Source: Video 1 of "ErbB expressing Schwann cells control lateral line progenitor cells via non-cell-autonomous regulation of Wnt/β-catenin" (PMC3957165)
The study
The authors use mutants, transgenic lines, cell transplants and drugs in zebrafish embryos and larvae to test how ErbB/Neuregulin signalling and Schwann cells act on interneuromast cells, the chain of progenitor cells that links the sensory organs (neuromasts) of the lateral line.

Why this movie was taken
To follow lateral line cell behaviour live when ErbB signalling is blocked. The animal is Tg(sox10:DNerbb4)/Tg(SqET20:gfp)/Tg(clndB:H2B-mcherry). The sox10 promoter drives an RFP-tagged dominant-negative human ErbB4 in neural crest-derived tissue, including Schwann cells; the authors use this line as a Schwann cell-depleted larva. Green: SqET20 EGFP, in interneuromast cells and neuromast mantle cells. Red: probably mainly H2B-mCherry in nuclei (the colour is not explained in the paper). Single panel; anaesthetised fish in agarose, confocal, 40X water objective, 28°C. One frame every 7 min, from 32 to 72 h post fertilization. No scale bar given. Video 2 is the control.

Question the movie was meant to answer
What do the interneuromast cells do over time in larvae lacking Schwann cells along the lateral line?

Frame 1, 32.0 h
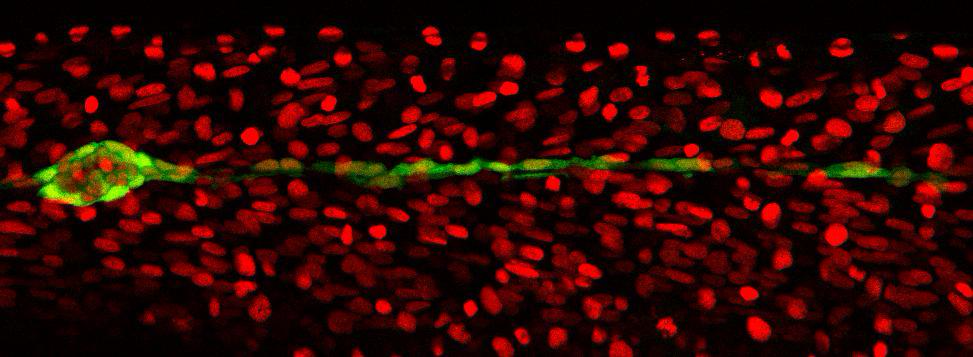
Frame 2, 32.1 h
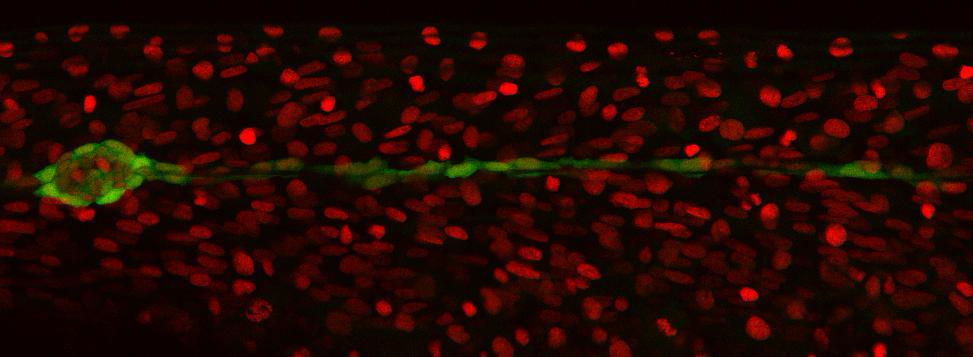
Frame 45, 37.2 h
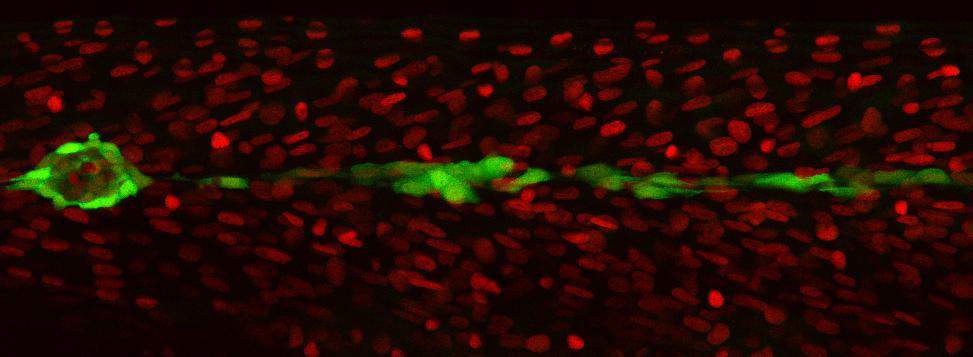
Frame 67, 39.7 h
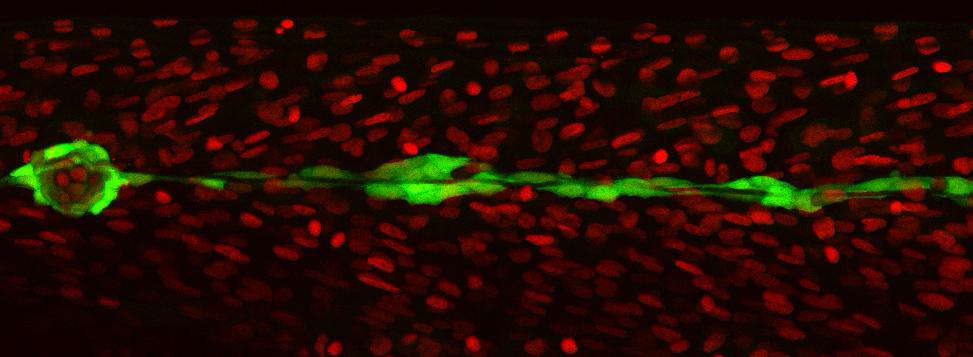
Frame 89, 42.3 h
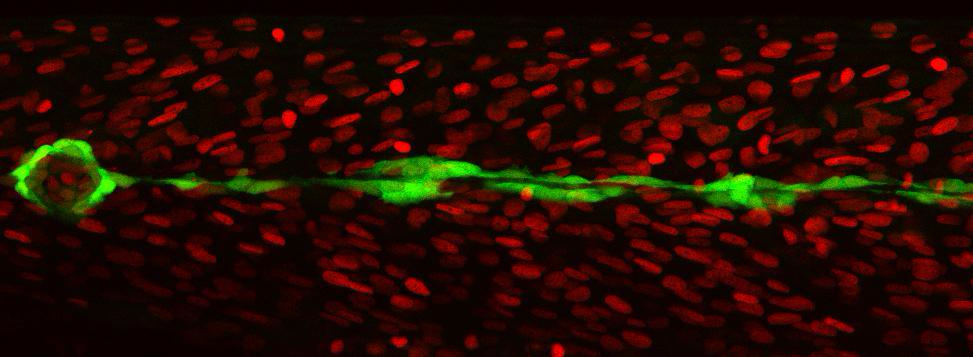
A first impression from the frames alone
Progenitors gather hours before the first visible division. In the frames, the chain cells slide alongside one another and heap up by 37.2 h, while the first clear division in the chain is at about 39.0 h. Neighbouring tissue shows condensed chromosomes earlier, so mitosis was detectable. Release from a presumed Schwann cell brake may first change adhesion or motility and only later the cell cycle (inference). That would mean two separable outputs, not clustering as a by-product of crowding.

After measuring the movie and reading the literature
One progenitor clump forms before visible cell division
In one zebrafish larva made to lack Schwann cells, one of four clumps of lateral line progenitor cells formed by cells sliding together about two hours before any chain cell was seen to divide, although the paper says that dividing comes first; whether the cells had already begun copying their DNA cannot be seen.

The tests that would settle the reader's interpretation are missing: no cell-cycle marker, no division block, no full stacks, no control before 48 h, one fish. What can be kept is narrower: in 1 of 4 groups, gathering came before visible division.

Without Schwann cells, interneuromast cells make extra sensory organs. The source paper says, citing this movie, that they first proliferate and then migrate and cluster. In the largest group the visible order is the reverse. Between 36.5 and 37.6 h the chain thickens from about 30 to 48 px and then stays there; the step survives changes of threshold. Occupied length shrinks by a third, the anterior flank empties, and strands slide over one another. A coarse blob count stays at 14-16 through frame 51 and rises to 24 by frame 75, once divisions have begun.

I read every frame for mitosis and found none certain in the chain in frames 1-60. The first is at 39.0-39.2 h, in group 3; the first certain one in the heap is at about 40.8 h. Epidermal mitoses are visible earlier, and about six chain divisions follow within three hours, so zero is unlikely to be chance.

Some measurements go the other way. Groups 2-4 thicken mainly while divisions occur, so the paper's order fits 3 of 4 groups. Fixed-threshold area rose 58%, which I attribute to brightening and to cells entering view. The finer blob count is noisy and rises at frame 59, just before the first seen division; whole-chain counts rise over frames 11-27. A few hidden divisions therefore cannot be excluded. The control stays thin but starts at 48 h, so dependence on Schwann cell loss is untested.

Motility first and cell cycle later is inference. Mitosis ends a cycle begun hours before, and BrdU given from 32 to 48 h labels 70-85% of these cells, so S phase may precede gathering. Dkk1b leaves a thin, mostly unlabelled chain without extra organs, which suggests a shared Wnt switch or dependence on proliferation. Fgf inhibition already separates proliferation from rosettes.

Nearest reports: accumulation after migration in regeneration (PMC4823859), and clusters attributed to proliferation (PMC9285731). No opened paper times gathering against first mitosis in Schwann cell-deficient larvae.

Verdict: observation confirmed for one group; 'not crowding by division' is supported there; 'two separable outputs' remains untested.

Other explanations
1) Cell-cycle entry (S/G2) precedes or accompanies gathering and only mitosis is late. For: the BrdU index and the burst of mitoses at 39-41.5 h. Against: nothing in the movie. About 0.55; compatible with the observation.
2) Chain divisions before 39 h hidden by projection, crowding or dim chain nuclei. For: noisy fine-scale counts rise at frame 59, and whole-chain blobs rise over frames 11-27. Against: later divisions are plain even inside the crowd; 0 against an expected 7-15. About 0.15 for one or two missed; about 0.05 that they made the heap.
3) GFP brightening, focus or drift. For: fixed-threshold area is inflated. Against: several thresholds agree, registration is smooth, cells visibly overlap. About 0.03.
4) Divisions before 32 h supplied cells. For: the chain is double at frame 1. Nothing was recorded. About 0.35 as a contributor; the 37 h step would still be rearrangement.
5) Ordinary behaviour at 32-38 h, unrelated to Schwann cell loss; no control covers it. About 0.2.
6) A transient reshuffle: the heap later splits into two organs. Against: it persists as organ-forming tissue. About 0.1.

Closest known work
Nearest: PMC3957165 (source; opened), same movie, opposite stated order.
PMC4823859 (Sanchez 2016; passages opened): after neuromast ablation interneuromast cells move in, reconnect and accumulate before Sox2 and organ formation. Same: movement and accumulation come early. Differs: injury at 3 dpf; a search for BrdU and division-block terms gave no match.
PMC9285731 (2022; passages opened): after fin amputation proliferation is seen before clusters, and 'cells gradually pile up'; it offers proliferation as the cause of clustering.
PMC12190344 (abstract opening only): rosette mechanics in the primordium; more distant.
Left as new: in one Schwann cell-deficient larva, one group heaps about two hours before the first visible chain mitosis. Early movement itself, and separating proliferation from rosette formation, are already published.

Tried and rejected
Threshold artefact (several schemes agree). Drift or spliced frames (smooth, no registration jumps). Early division candidates at frames 3-6, 13-16, 25-32 and 34-49 (diffuse nuclei, no daughters). Condensed body beside the first neuromast at frames 31-33 (fragments, no daughters; read as debris). Flank emptying by the adaptive threshold (inflated by brightening; fixed threshold used). Generalising to all groups (rejected, 1 of 4). An exact nuclear count was not possible; the blob count is only a rough proxy and its finer scale is noisy.

